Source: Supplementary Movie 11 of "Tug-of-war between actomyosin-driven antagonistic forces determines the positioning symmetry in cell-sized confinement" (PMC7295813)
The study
The authors enclose cytoplasmic extract from Xenopus laevis eggs (metaphase) in water-in-oil droplets surrounded by a single layer of phospholipid, flattened between PDMS-coated glass slides. There are no whole cells and no nucleus. Actin and myosin in the extract gather organelles and other material into one rounded body, called the "cluster", used as a stand-in for a nucleus. Nocodazole is added to prevent microtubule polymerization. The authors ask what sets the position of the cluster.

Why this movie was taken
It is an example of cluster behaviour after the cluster has formed; no added protein or actomyosin inhibitor is mentioned for this movie. One droplet is shown in two panels: left, fluorescence in yellow, apparently TMR-LifeAct, which labels actin filaments; right, bright field. The panels are not labelled. The clock (min:s) runs from 0:00 to 3:00, about 3 s per frame; 0:00 is typically about 1 min after cluster formation. Chamber height 60 µm, 20 °C. Scale bars 50 µm.

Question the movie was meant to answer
Does the position of the cluster within the droplet change over time, and if so, how?

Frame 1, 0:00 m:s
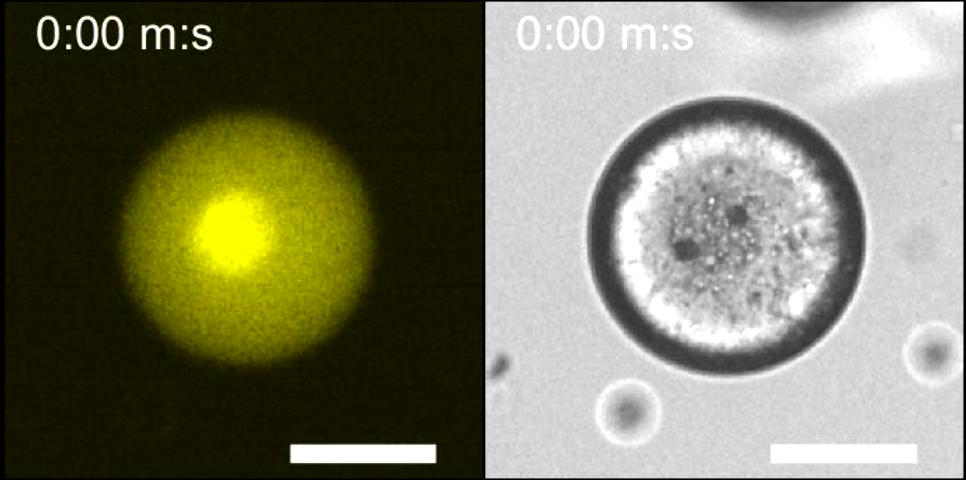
Metaphase Xenopus egg extract, enclosed by a phospholipid monolayer, carries on the mechanics of cytoplasm here without a nucleus, a whole cell or, because of nocodazole, microtubules. Any force on the cluster therefore most likely comes from actomyosin. In such extracts, actin assembles into a network throughout the volume, myosin II motors pull the filaments together, and the contracting gel sweeps organelles inward while filaments disassemble and monomers are recycled to build new network.

The test is whether the cluster, once formed, holds its place. Contraction that is equal from all sides could keep it centred, whereas network bridging it to the boundary on one side could drag it outward. Passive drift is a third possibility.

At this starting point, much of the gathering has been done: LifeAct marks one actin-rich body about 25–30 µm across in a droplet roughly 90 µm wide. The cluster lies only about 5 µm from the droplet's centre. Bright granules, probably vesicles and other organelles, crowd the same central region along with two dark bodies, perhaps pigment or aggregated material. They still spread over about 34 µm, slightly wider than the LifeAct body, so one frame cannot tell whether packing is complete. LifeAct also fills the surrounding extract, consistent with remaining actin there, though diffuse signal may include unbound probe. No distinct wave or bridge to the boundary is resolved, and one frame cannot show whether this near-central position is stable.

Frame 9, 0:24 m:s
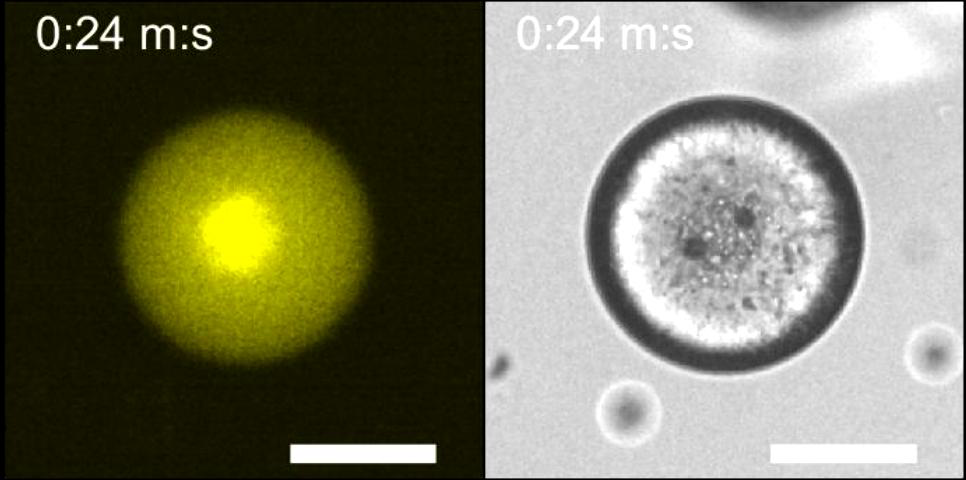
The cluster is not holding still: it has begun edging toward the droplet's centre. The LifeAct-rich body has shifted by roughly 2 µm, cutting its offset from about 5 to about 3 µm. The two dark bodies move the same way by a similar amount and keep nearly the same spacing, so the gathered material travels as a mechanically linked unit. The move is gradual, about 5 µm/min, without a sudden jerk, and the droplet boundary barely moves. A smaller dark particle outside the cluster shifts partly in the opposite direction, which argues against the whole extract simply sliding.

This direction is what a centring force would give. Probably the surrounding actomyosin network flows inward, and the cluster's off-centre position makes the resulting drag or pressure unequal on its two sides. A bridge to the nearer boundary would have pulled it the other way. Passive drift remains possible over so short a distance.

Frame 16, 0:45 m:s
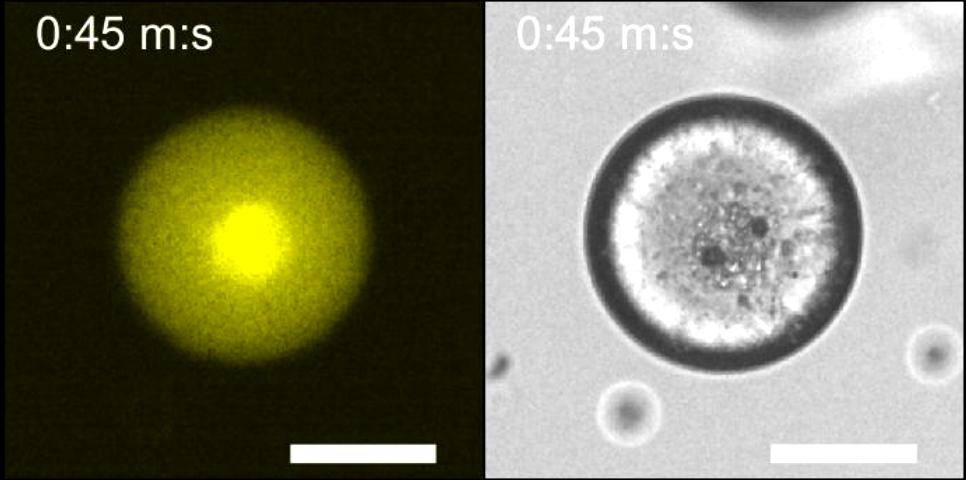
The cluster has not stopped at the centre: it has crossed it, gaining speed, and is now off-centre on the opposite side. The LifeAct-rich body travelled about 6 µm, accelerating from roughly 10 to 20 µm/min, and ends about 3 µm past the droplet's middle. The two dark bodies moved with it and drew together by about 1 µm, so the packed material behaves as one unit that may still be tightening.

At this scale viscosity leaves no inertia to cause overshoot, so a purely centring force would have slowed and stopped the cluster. My earlier centring reading therefore no longer suffices; speeding up through the middle suggests a pull toward the side it now approaches, or a push from behind. Probably actomyosin linking the cluster to that boundary is contracting. Dark radial streaks near that rim became clearer, but LifeAct shows no distinct bridge there.

Material on both flanks streams backward as the cluster advances, and a ring-shaped, vesicle-like body beside it slips about 4–5 µm rearward. Extract displaced in a closed droplet would do this, so the flow may be a consequence of the cluster's motion. A self-driven circulating current remains possible.

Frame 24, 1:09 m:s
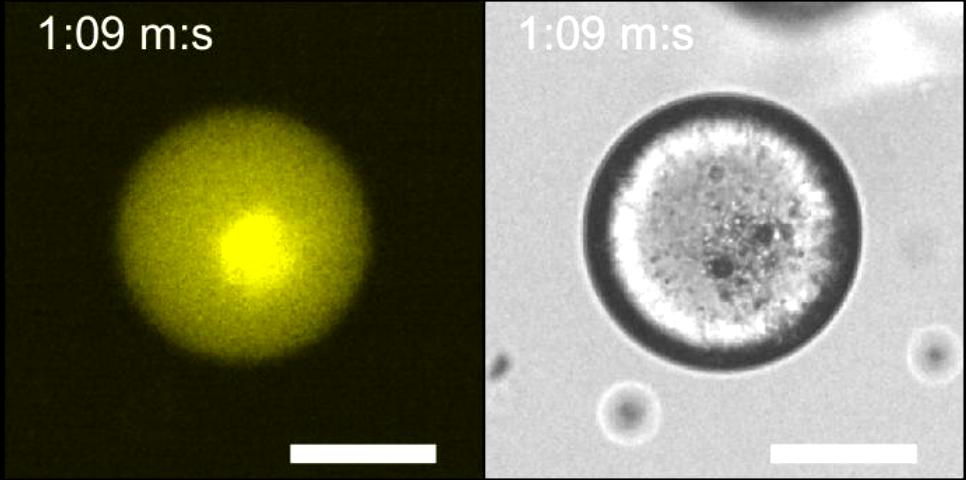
The cluster moves further off centre, fast at first and then at less than half the speed, and it changes direction. Its LifeAct-rich body advances about 4 µm and ends about 6–8 µm from the droplet's middle. It keeps nearly 18 µm/min until about 0:54, then slows to 7–8 µm/min without stopping. At about 1:00 its path veers by roughly 50°, so it heads for a different stretch of the boundary. The two dark bodies draw slightly closer and their axis turns a few degrees, so the cluster is a cohesive mass, perhaps pulled unevenly.

Nothing returns it to the centre, which further weakens pure centring. The slowing with a turn suits a pull whose direction shifts, for example one actomyosin link giving way as another takes the load, but this is a guess and LifeAct resolves no bridge. Resistance near the boundary could also deflect it.

The dark particle ahead now lies closer, partly because the cluster has come up to it, and the particle slides along the front. The ring-shaped body behind and a dark body on the opposite flank each move rearward by about 5 µm, continuing the return flow expected around an advancing mass in a sealed droplet.

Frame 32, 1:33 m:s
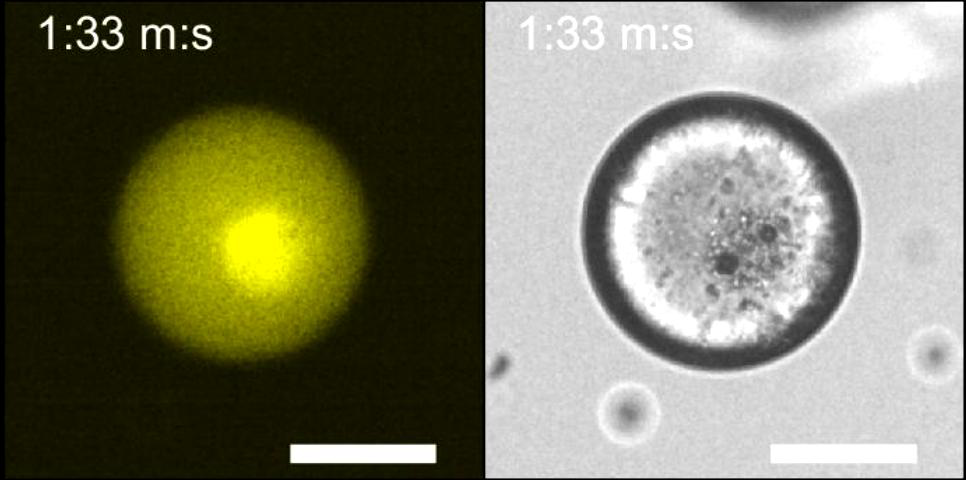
The cluster keeps moving off centre along its new heading, slowly but without a pause. The LifeAct-rich body advances about 2.5–3 µm at roughly 6–7 µm/min, leaving it about 8–9 µm from the droplet's middle. The two dark bodies shift with it and stay together, so the cluster remains cohesive.

The surroundings no longer move in one way. The ring-shaped body behind the cluster reverses its earlier retreat and travels about 6 µm inward, mostly late in the interval, while the dark body on the opposite flank keeps sliding rearward by 4–5 µm. Return flow therefore continues on that flank, while material behind the cluster has begun to be drawn inward. At about 1:30 a very faint rise in LifeAct appears on the far side of the droplet, only a few per cent above its surroundings. It may be the start of a contracting actomyosin front, but is too weak here to be sure.

Inward flow behind the cluster and outward progress ahead can coexist if tension on the near side exceeds opposing pull and drag, or if material arriving from behind pushes it. The dark particle ahead does not close in; it slips around the cluster's front toward a flank. LifeAct still resolves no bridge, so boundary attachment remains an inference.

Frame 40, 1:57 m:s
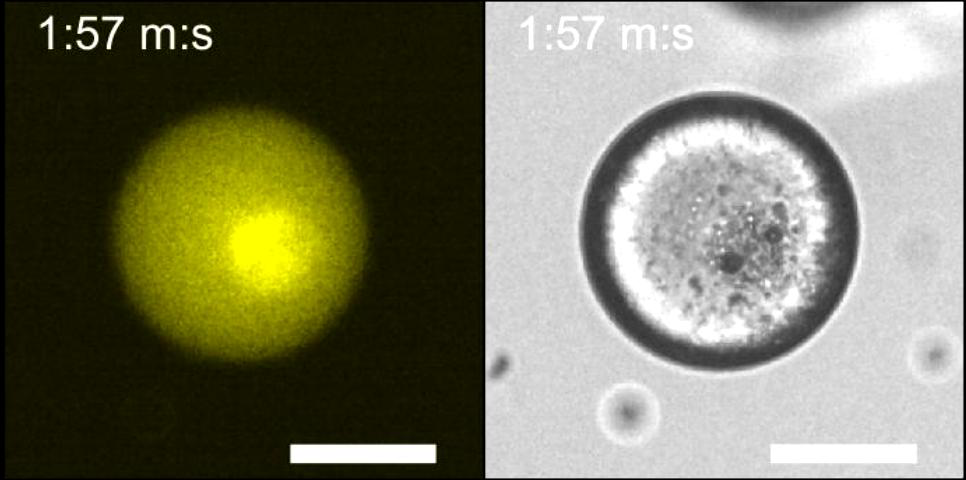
The cluster keeps moving off centre at a similar slow pace, with no sign of recentring, while a faint LifeAct band sweeps inward behind it. Its LifeAct-rich body advances about 2 µm toward the near boundary (roughly 5 µm/min), ending about 10–11 µm from the droplet's middle. The two dark bodies move with it and keep their spacing, so the core still behaves as one unit.

The band is only 2–4 per cent brighter than its surroundings. It travels in from the far side, from about 25–30 µm to about 10 µm from the droplet's centre, at very roughly 40 µm/min. This is probably a weak actomyosin wave: in other such droplets, waves start near the boundary and carry material toward the centre (PMC13639344). A bright granule in the same region travels about 7 µm toward the cluster, and the ring-shaped body first approaches, then partly retreats, as if carried briefly and released.

On the flanks material still goes backward: a dark body slides about 5 µm rearward, and the particle that was ahead is now beside the cluster. The advance fits stronger tension on the near side, but LifeAct resolves no bridge there. A wave reaching the rear could help push the cluster outward, and circulating extract could contribute.

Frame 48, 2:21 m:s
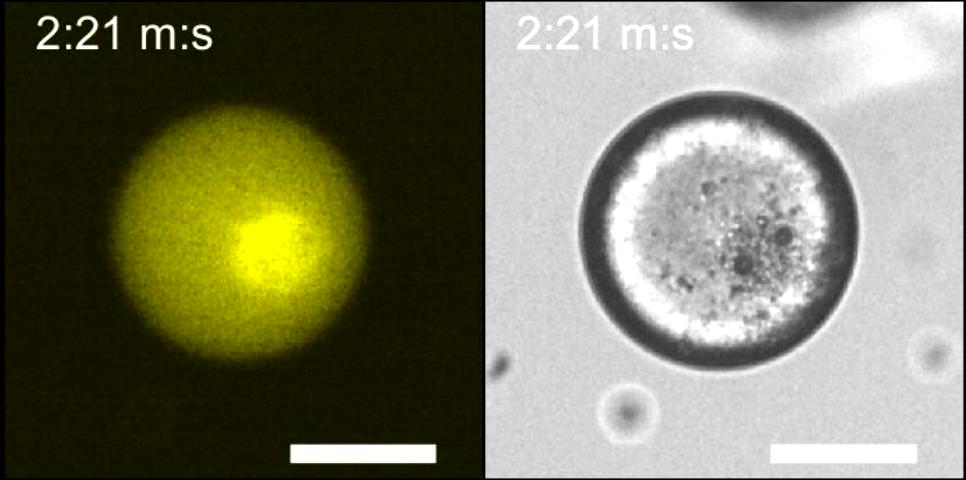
The cluster picks up speed slightly and moves still further from the droplet's centre as the faint LifeAct band reaches its rear. Its LifeAct-rich body and the two dark bodies, with nearly unchanged spacing, advance together by 3–4 µm at about 5–10 µm/min, fastest near 2:00–2:06. The cluster now sits about 13–14 µm off centre. It has not reached the boundary, yet nothing brings it back.

The band blends into the cluster's rear by about 2:10–2:15, and bright granules directly behind also move inward. If it is an actomyosin wave, it may be adding new network to the cluster and pushing on its trailing side. The gain in speed is too small, and the timing too loose, to show that it drives the advance.

The counterflow continues around the sides. The ring-shaped body drifts about 6 µm away and a dark body on each flank moves rearward by 2–3 µm. In a sealed droplet an advancing mass displaces extract, which must pass around it, so such flow does not identify the driver.

A LifeAct-dim spot becomes discernible at the leading dark body, which may exclude actin or block light. A contracting actomyosin link to the near boundary remains my favoured guess, since movement has continued toward one side, but LifeAct still resolves no bridge.

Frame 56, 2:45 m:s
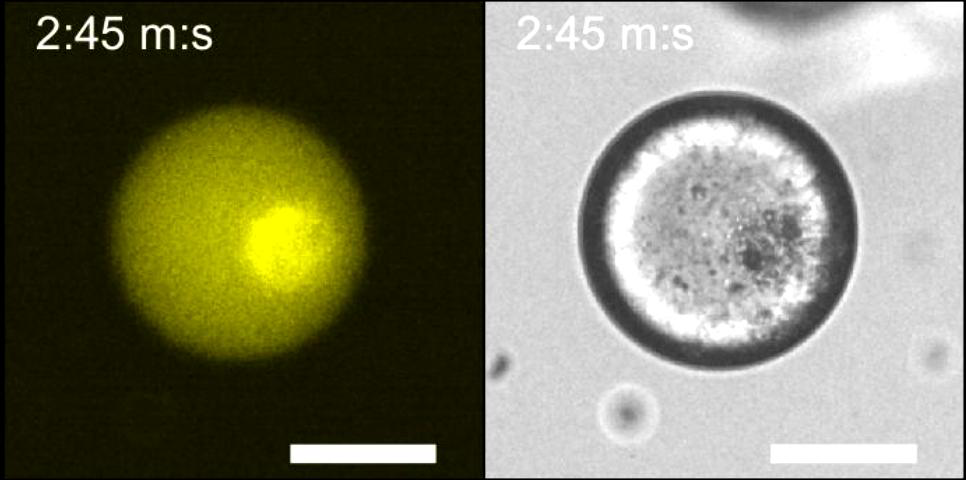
The cluster makes another burst toward the near boundary, then slows, and is now clearly eccentric. Its LifeAct-rich body and the two dark bodies advance about 3–4 µm. Most of that falls between about 2:24 and 2:33, at roughly 15 µm/min, before the pace drops to a few µm/min. The cluster's centre now lies about 16–17 µm from the droplet's middle, although a gap of LifeAct-dimmer extract still separates it from the boundary.

The fast and slow phases again suggest intermittent contraction, probably of actomyosin linking cluster and boundary, with drag or compressed material slowing it between bursts. Dark radial streaks ahead of the cluster are clearer, as strained network might appear, but refraction near the curved rim could also produce them, and LifeAct still resolves no bridge.

The ring-shaped body recedes another 3 µm or so, whereas the dark body on one flank barely moves. The counterflow is therefore less uniform than it looked last time, and a circulating current remains an alternative driver.

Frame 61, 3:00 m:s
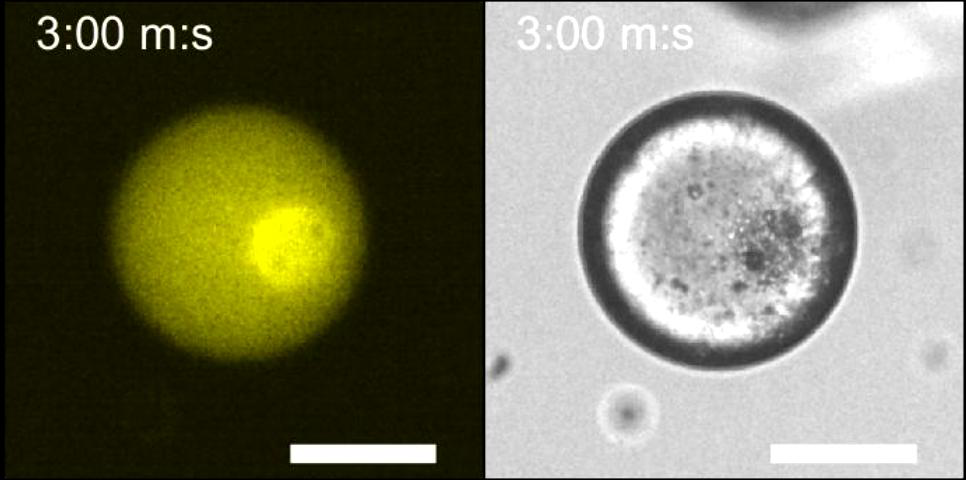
The cluster ends the movie in a slow creep, still heading outward. Its LifeAct-rich body gains only about 1 µm and the two dark bodies less than 1 µm, so the last burst has largely been spent, with pull and resistance probably close to balance. The cluster now sits about 18 µm off centre, with a narrow gap of LifeAct-dimmer extract still separating it from the boundary. The ring-shaped body and flank material barely move, so counterflow fades along with the advance, as expected if the moving cluster displaces that fluid. The LifeAct-dim spot at the leading dark body, already present for most of a minute, is now at its most distinct; that body may exclude actin or simply block light.

Overall, the cluster's near-central position was not stable: it crossed the middle, turned, and moved outward at an uneven pace without returning. Intermittent contraction of an actomyosin link to the boundary fits best, and bridges of this kind were reported to pull clusters outward in other such droplets (PMC13639344), but no bridge was resolved here. Severing such a link or inhibiting myosin would help distinguish it from circulating flow.

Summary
Metaphase egg extract builds a contractile actin network that myosin pulls together, and filament turnover can renew it. With nocodazole present, microtubules are unlikely to contribute. By 0:00 this contraction had already gathered a LifeAct-rich cluster, about 5 µm from the droplet's centre. The cluster edged toward the centre by 0:24, accelerated through it, and was off-centre on the opposite side by 0:45. It kept about 18 µm/min until about 0:54, then slowed to roughly 5–8 µm/min and veered by about 50° at about 1:00. It continued outward without a pause, with a further burst at about 2:24–2:33. It ended at 3:00 roughly 18–20 µm off centre, close to one boundary, and never turned back. Its embedded dark bodies travelled together, so the cluster is mechanically cohesive. Material on its flanks streamed rearward, as displaced extract would, while a faint LifeAct band moved inward behind it between about 1:30 and 2:15. Crossing the centre at rising speed argues against centring force alone. Actomyosin contracting between cluster and boundary is my favoured guess, but LifeAct resolved no bridge and circulating flow remains possible. In other such droplets, bridges pull the cluster outward and inward waves clear the filaments that would form them, so whichever comes first sets its position (PMC13639344). Related work in the same kind of extract also attributes off-centring to transient boundary attachments, unaffected by nocodazole (PMC7173961).

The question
Yes, the cluster's position changes: it moves from near the centre toward the boundary, past the middle and to the side opposite its starting offset. For this droplet, the movie answers that clearly. Both panels show it at 0:00 (about 5 µm off centre), 0:45 (past centre), 1:33 (about 9 µm), 2:21 (about 14 µm) and 3:00 (about 18–20 µm). The cluster is still creeping at the end, and a narrow gap separates it from the boundary, so the final resting position is not shown. The movie does not identify the force, and one droplet cannot show how general this behaviour is.

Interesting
1. The cluster keeps compacting while it moves. Its two dark bodies close from about 22 to 16–17 µm, and the mass of dark granular material shrinks from about 34 to 26 µm across, mostly by 1:33. The LifeAct-rich body does not shrink in step, though its core is too bright to measure well. Contraction or tilting could explain it. Moderately sure; test with 3D bead tracking and myosin inhibition.

2. The droplet shifts about 3.4 µm, roughly against the cluster's early direction, while neighbouring objects stay put. The shift is fairly even until about 2:00 and does not follow the cluster's bursts, which favours slow drift of the droplet over traction tied to cluster motion. The shift is certain, its cause is not. Test by comparing shift directions across many droplets, with and without myosin inhibition.

3. The faint inward band is probably an actomyosin wave. It is only 2–4 per cent above its surroundings and seen once, so confidence is moderate. Because it reaches the cluster from the far side, it could push the cluster outward here, although waves are usually credited with centring. Test with confocal imaging of actin and myosin.

4. The ring-shaped body starts beside the cluster yet escapes capture, receding behind it apart from one inward excursion near 1:15–1:42. It might lack actin attachment or ride return flow at another depth. Low confidence; test with 3D tracking of inert and actin-binding beads.

